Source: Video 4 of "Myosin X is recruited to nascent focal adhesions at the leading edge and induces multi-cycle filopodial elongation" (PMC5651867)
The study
The authors use multi-colour total internal reflection fluorescence microscopy (TIRFM), which images only the part of the cell close to the glass, to follow myosin X together with actin or actin-regulating and adhesion proteins in COS7 cells (African green monkey kidney) grown on collagen I. Filopodia are thin, finger-like protrusions of the cell edge; expressing extra myosin X is known to increase them.

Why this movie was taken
It is one of a set pairing myosin X with a different partner protein each time. Here a living cell expresses EGFP-myosin X (green) and integrin-β1-mCherry (an adhesion receptor subunit; taken to be the red channel, as the supplement does not state the display colours). It is a single merged panel, a small crop 24 by 87 pixels. The two lasers were alternated, at room temperature (about 25 °C). The printed clock runs from 0 to 130 s over 66 frames, about 2 s apart. The scale for the movie is not stated.

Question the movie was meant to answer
Where are myosin X and integrin-β1 over time at the cell edge and in filopodia, and how do their distributions compare?

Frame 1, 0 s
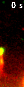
This is the margin of a COS7 cell spreading on collagen, where filopodia reach out over the matrix. A filopodium is a sleeve of membrane around a bundle of actin filaments with their barbed ends facing the tip. Myosin X walks toward barbed ends, so it gathers at tips, and in other work its FERM domain binds the tail of β-integrins and helps integrin-based adhesions form there. Integrin-β1, paired with an α subunit, is a collagen receptor embedded in the membrane. The pairing here asks whether the receptor shares the motor's pattern or spreads along the protrusion independently of it.

At the start one filopodium already extends from the cell edge, cut lengthwise by the crop. Myosin X is concentrated in its tip, and integrin-β1 is there too, since both signals overlap strongly. Behind the tip, integrin-β1 continues down the shaft to the cell, while myosin X is sparse apart from a weaker patch partway along. The lamella at the base carries diffuse integrin-β1 with a little myosin X, and a brighter region of both on the far side may be an adhesion or the start of another protrusion. A single frame cannot show whether the motor brings the receptor to the tip.

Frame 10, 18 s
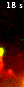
The cell edge beside the existing filopodium is starting a small new protrusion, and integrin-β1 is concentrated in it early. The receptor is faintly enriched at the margin by about 8 s, forms a distinct patch by 12 s, and by 16 to 18 s sits in a bump that has pushed slightly forward. Myosin X is not absent: a weak focus rises above the neighbouring margin from about 12 s, within the same patch, though nothing like the bright cluster on the older tip. Local actin polymerization probably drives the bulge. Integrin-β1 could be gathering by diffusion and capture on collagen, though membrane pressed closer to the glass would also brighten in TIRFM.

The older filopodium barely changes length and keeps both proteins at its tip, which may be anchored to the matrix. Along its shaft, the weaker myosin X patch slips a little toward the cell and fades while integrin-β1 remains. Rearward actin flow carrying bound motors, followed by their release, could explain this, but the crop cuts the shaft, so sideways movement is also possible.

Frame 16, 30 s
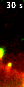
The small protrusion is turning into a filopodium, and the weak myosin X focus in the bump condenses into a bright cluster. The motor strengthens at about 22 to 24 s, is clear by 26 s, and by 28 to 30 s forms a compact spot at the leading tip. The tip moves forward steadily as the cluster brightens, leaving a short integrin-β1-rich stalk with little myosin X behind it. Probably actin filaments in the bulge are converging into a bundle, and motors gather at their clustered barbed ends while polymerization pushes the membrane out.

Integrin-β1 enrichment is therefore conspicuous before the bright motor cluster, so that cluster is not needed to bring the first receptors. The order of first arrival is less certain, because the motor was already faint there and its dimmest signal is cut off by the display. Whether the motor then concentrates more receptor at the tip is unclear, because integrin-β1 is already near display saturation.

The older filopodium's tip holds its position with both proteins, while integrin-β1 along its shaft dims, through receptor loss, lifting from the glass or sideways drift out of the crop.

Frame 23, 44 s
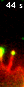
The new filopodium is now elongating at a nearly constant rate, its tip advancing by a similar step in each 2 s interval without pausing or retracting. Myosin X stays in one compact cluster at the moving tip and leaves almost none along the lengthening shaft, so the motors keep pace with the growing end. Probably actin subunits add at the barbed ends beneath the tip membrane while myosin X steps forward or rebinds there, counteracting any rearward actin flow.

Integrin-β1 moves with the tip cluster but also fills the whole new shaft back to the lamella. Receptors could enter with membrane drawn from the cell, diffuse along it or be left behind as the tip advances; tip transport by myosin X alone would not explain this continuous distribution. The slight lead of integrin-β1 over myosin X may reflect alternating exposures of a moving tip.

The older filopodium's tip stays put with both proteins, so growth is controlled locally in each protrusion.

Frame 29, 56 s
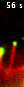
The new filopodium keeps elongating at nearly the same rate, without a pause, and its tip has passed that of its stationary neighbour. The growing tip still holds a compact myosin X cluster, but its integrin-β1 falls relative to the motor: the two overlap strongly until about 50 s, then myosin X increasingly dominates through 56 s. So this tip can keep extending with its motor cluster while losing visible receptor, and the two proteins are not locked together in a fixed ratio.

Integrin-β1 still runs continuously to the lamella, but the shaft is thinner and dimmer. Probably a limited receptor supply is spreading over more membrane, with diffusion from the base failing to keep the tip filled. Lifting from the glass could dim the shaft, but alone would not spare myosin X at the tip. General mCherry bleaching fits poorly, because the older tip and lamella remain bright, although saturation may hide modest loss. The shaft's base also shifts slightly sideways, away from the older filopodium, suggesting it is not firmly anchored.

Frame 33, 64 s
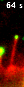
The new filopodium keeps elongating at a nearly steady rate, if anything slightly faster in the last 4 s, and myosin X stays compact at its tip with almost none along the shaft. Probably barbed-end polymerization continues beneath the tip, with motors stepping or rebinding to keep pace.

Meanwhile, integrin-β1 builds up where the shaft joins the lamella. The root brightens by about 60 s and becomes a distinct patch with a slight forward wedge by 62 to 64 s, without matching myosin X enrichment. A nascent adhesion could be capturing receptor there, or the lamella may be pressing closer to the glass. The shaft also shifts a little further from its stationary neighbour, so any new adhesion has not yet clearly fixed it.

Tip integrin-β1 relative to myosin X now fluctuates, rising at 58 and 62 s, so the earlier inference of progressive receptor depletion was too strong. The receptor persists there at a variable level, though tip movement between alternating exposures could contribute.

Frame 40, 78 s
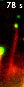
The new filopodium keeps lengthening, advancing fastest between about 64 and 72 s and then slowing a little. Myosin X remains one compact cluster at the tip, so polymerization probably still outruns rearward actin flow, with motors stepping or rebinding at the barbed ends. The tip swings away from the stationary older filopodium until about 70 s, then back, leaving a gently bent shaft by 78 s. The tip is therefore probably not firmly attached, while the root holds roughly the same place.

Integrin-β1 still runs along the shaft but is dimmer near the tip, and its tip signal fluctuates. At 74 s it caps the front of the motor cluster, though alternating exposures of a moving tip could do this. The root patch becomes more diffuse and dimmer by 78 s, which weakens the earlier idea of a maturing adhesion there.

A separate myosin X spot without visible integrin-β1 brightens ahead of the tip at 66 to 68 s and then stays nearly put. It could be material on the glass or another protrusion's tip; nothing shows that this filopodium released it. Another myosin X spot, fixed beside the filopodium's path since the start, brightens as the tip swings toward it around 70 s and dims afterwards.

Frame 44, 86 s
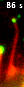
The new filopodium keeps extending at a steady pace, with no further slowing, but its growing end now turns toward the older filopodium. The compact myosin X cluster swings that way while the lower and middle shaft hardly moves, so the bend sharpens just behind the tip. Polymerization is probably still pushing a flexible actin bundle whose distal end is weakly attached; resistance at the tip or contact with collagen could deflect it. The stationary myosin X spot stays separate as the tip approaches beside it.

Integrin-β1 builds up again at the root, from a diffuse haze at 78 s to a dense wedge by 86 s, and the adjoining shaft brightens too. Its fading at 78 s was therefore temporary. Myosin X rises in the root as well, more modestly. Receptor capture at an adhesion could explain the receptor's return, but a rise in both proteins also fits a broadening base lying closer to the glass. At the tip, integrin-β1 peaks at 80 s, falls by 84 s and partly recovers, while myosin X stays bright, so receptor level there still varies without an obvious effect on elongation.

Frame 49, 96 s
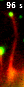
The new filopodium is still elongating steadily, and myosin X remains one compact cluster at its end, so barbed-end assembly probably still outpaces rearward actin flow. The tip keeps swinging toward the older filopodium while the lower shaft stays near its line, extending the bend into a longer arc. Its cluster passes beside the separate myosin X spot without merging. That spot shifts slightly away around 92 to 94 s, so it is less fixed than I described, and its origin remains unclear.

At the root, the integrin-β1 patch persists while the slow rise of myosin X within it accelerates, so that by 96 s the motor is about half as bright again as at 86 s. Both proteins now share this patch. Motors could be joining an adhesion or entering the actin bundle there, or thicker cytoplasm may be lying closer to the glass.

Tip integrin-β1 fluctuates and shifts from the front of the motor cluster at 90 s to its rear at 94 s, which argues against a stable receptor cap.

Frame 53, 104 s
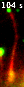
The new filopodium keeps elongating, but its tip advances more slowly than over the preceding 10 s, at roughly two thirds of its early rate. Myosin X stays in one compact cluster at the tip, which continues to swing toward the older filopodium. Assembly at the barbed ends probably still exceeds rearward flow, by a smaller margin. Integrin-β1 in the tip falls relative to the motor from 100 s and is low by 104 s, although it still reaches along the shaft to just behind the cluster. The tip thus advances with little visible receptor, another sign that the two are not tightly coupled, though its receptor level has recovered before.

At the root, myosin X forms a denser core within the integrin-β1 patch, which narrows by 104 s. A faint line of myosin X now also runs from this core up the lower shaft, which had shown almost none. Motors may therefore be entering the bundle where actin filaments converge; collection with receptor in an adhesion remains possible.

The separate myosin X spot is not stationary, as I first described: it moves forward beside the tip, then jumps further ahead by 104 s, still without visible integrin-β1. It could be the tip of a thin, dim protrusion or a loose particle.

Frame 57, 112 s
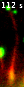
The new filopodium is still lengthening, but its tip now advances at barely half the rate of the previous interval. The compact myosin X cluster persists, so slowing does not mean motor loss; barbed-end assembly may have slowed, or rearward actin flow increased. The tip edges further toward the older filopodium while the middle shaft bows slightly the other way. A flexible bundle pushing against resistance at its tip could bend like this, but sideways drift is also possible.

Integrin-β1 thins along the distal half, and by 112 s its signal breaks near the bend. Since the tip continues forward, this is probably not severing. Integrin-β1 also dims from 106 to 112 s in the lamella, in the haze around the cell and in the older tip, where myosin X now dominates, so much of this thinning is shared and may come from focus or bleaching as well as sparse receptor or shaft lifting. Myosin X and integrin-β1 remain together at the root, while tip integrin-β1 stays low after a slight rise at 106 to 108 s.

The separate myosin X spot moves back beside the distal shaft by 106 s, then lingers there and looks brighter, still without clear integrin-β1. This reversal weakens the idea of a steadily extending protrusion, though a waving tip or mobile particle remains possible.

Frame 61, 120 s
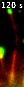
The new filopodium stops lengthening and begins to shorten. Its tip slips back slightly at 114 to 116 s, retreats fastest by 118 s, then pauses, also swinging away from the older filopodium. The shaft bends no more than before, so its bundle has probably lost length, with rearward actin flow now outpacing barbed-end assembly, though tilting off the glass could contribute. Myosin X stays compact and bright at the retreating tip, so a motor cluster there does not guarantee extension.

Integrin-β1 reappears at the rear of that cluster from 116 s. It spans the earlier shaft gap at 114 to 118 s, supporting continuity rather than severing, and dims again midway by 120 s. Receptor recovers in the older tip and the surrounding haze over the same seconds, so part of this return is not specific to the new filopodium. Root receptor spreads toward the older filopodium at 114 s, then the shared patch fades and narrows abruptly by 120 s, perhaps through adhesion weakening or lifting from the glass.

The separate myosin X spot moves away and fades, without following the retracting tip. The older tip's front stays in place, while its integrin-β1 is now concentrated toward the rear of its motor cluster.

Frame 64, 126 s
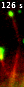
The new filopodium keeps shortening, so the pause at 120 s was brief. Its tip slips back in each interval, least in the last 2 s, and moves away from the older filopodium. The middle shaft bows further that way and its bend sharpens, but the bow is too small to explain the whole retreat, so the bundle has probably also lost length. Rearward actin flow exceeding barbed-end assembly fits best. The lower shaft and root drift the same way, so the base is probably weakly anchored or carried by the lamella.

The older filopodium keeps its front in place, but its myosin X cluster lengthens rearward along the shaft from 122 s, with integrin-β1 strongest in its rear part. Motors carried back by actin flow, or more of the shaft coming close to the glass, could explain this.

On the retreating tip, myosin X stays bright and compact, whereas integrin-β1 falls at 124 s and recovers at 126 s. The receptor again spans the mid-shaft at 122 to 124 s before thinning at the bend. Root signal flickers rather than declining steadily, weakening my suggestion of abrupt adhesion loss.

The separate myosin X spot brightens again, nearly in place, and a fainter speck beside the distal shaft also stays put, so neither follows the tip.

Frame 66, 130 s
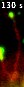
The new filopodium is still shortening, but more slowly: its tip slips back by smaller steps from 126 to 128 s and again to 130 s, without clearly stopping. Rearward actin flow probably still slightly exceeds barbed-end assembly. Myosin X remains compact at the tip, with integrin-β1 along its rear edge. The faint myosin X speck stays nearly in place as the tip nears it and the shaft comes to overlap it, so it may lie on the glass or be a small motor patch in the shaft.

Integrin-β1 now spans the bend in both frames, again favouring an intact shaft. A receptor-rich strand from the older filopodium reaches the new one's root at 128 s, suggesting a shared base. By 130 s the lower shaft dims and the root patch broadens, perhaps from changing contact with the glass. The older tip keeps its lengthened myosin X cluster.

Across the movie, myosin X persists at the tip through growth and retraction, while integrin-β1 varies there and also occupies shaft and root. They overlap without sharing one distribution.

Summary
Filopodia grow when actin assembly at the tip outpaces rearward actin flow. Myosin X walks toward the filaments' barbed ends and collects at the tip, whereas integrin-β1, a membrane collagen receptor, can enter the whole protrusion. In this COS7 cell, an older filopodium kept both proteins at a nearly stationary tip, though its receptor declined and its myosin X cluster lengthened rearward from 122 s. Beside it, integrin-β1 gathered at the margin by 8 to 12 s and a small bump formed by 18 s, with only weak myosin X. The motor condensed there from about 22 s and led a new filopodium by 30 s. This grew without a pause, fastest around 64 to 72 s and then ever more slowly, bending from about 78 s, while integrin-β1 lined its thinning shaft and fluctuated at its tip. Receptor accumulated at the root around 64 and 86 s, and myosin X rose there slowly from the mid-60s and steeply after about 84 s, with a faint extension up the lower shaft near 104 s. Growth was slow by 112 s and reversed from about 114 s; retraction was slower but continuing at 130 s. Myosin X stayed at the tip throughout. Actin was not labelled, so assembly and flow are inferred.

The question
Partly answered. Myosin X is concentrated at filopodial tips, with little along the new shaft and some at its root late on. Integrin-β1 overlaps it at tips but also occupies shafts, roots and lamella (0, 44 and 86 s). Over time the motor cluster follows the new tip out and back, while the receptor there varies: strong at 44 s, low around 104 to 112 s and partly restored by 130 s. Integrin-β1 was also conspicuous before the bright myosin X cluster at initiation (12 to 26 s). The movie does not show whether myosin X transports or activates integrin; in U2-OS cells, its integrin-binding FERM domain was needed for integrin activation at tips but not for transport (PMC8456781). Integrin-β1 also fades across the lamella and older tip, to roughly half by the end, and dips field-wide at 108 to 112 s, so part of its decline is probably bleaching or focus. Display saturation, a display floor that hides dim myosin X, alternating exposures, unequal brightness of the two labels, the clock overlying the tip near 112 s, and a crop with one complete filopodium limit the comparison.

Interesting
1. Integrin-β1 enrichment preceded the bright myosin X cluster by roughly 10 s, although a weak motor focus was already present from about 12 s. In this study's companion movies, vinculin and Arp2/3 also brighten the margin before the motor cluster, so early brightening may mark a thickening edge or closer contact with the glass rather than anything special to integrin. Receptor contact with collagen might still help select sites. Confidence is moderate that bright receptor precedes the bright cluster, low for which protein arrives first and for the cause. Test by adding a membrane marker, imaging many initiations, and blocking β1 or replacing collagen with polylysine.

2. The myosin X cluster persisted through growth, slowing and retraction, and growth continued while tip receptor was low. Cluster presence may therefore not set growth direction; actin assembly and flow may. In U2OS cells, tip myosin X accumulates during growth and stops accumulating when retraction begins (PMC11527427), but saturation hides such changes here. Confidence is high for persistence, low for mechanism. Test with labelled actin and flow speckles, unsaturated imaging, and acute inhibition of formins or myosin II.

3. The older tip, which held more receptor, stayed fixed, while the new tip swung and later retracted. Tip adhesion may stabilise filopodia, but the older tip also stayed fixed when its receptor was low at 108 to 112 s, and with two filopodia, one of them cut by the crop, confidence is low. Test by correlating tip motion with active-β1 antibody, talin or vinculin, and with integrin-binding-deficient myosin X.

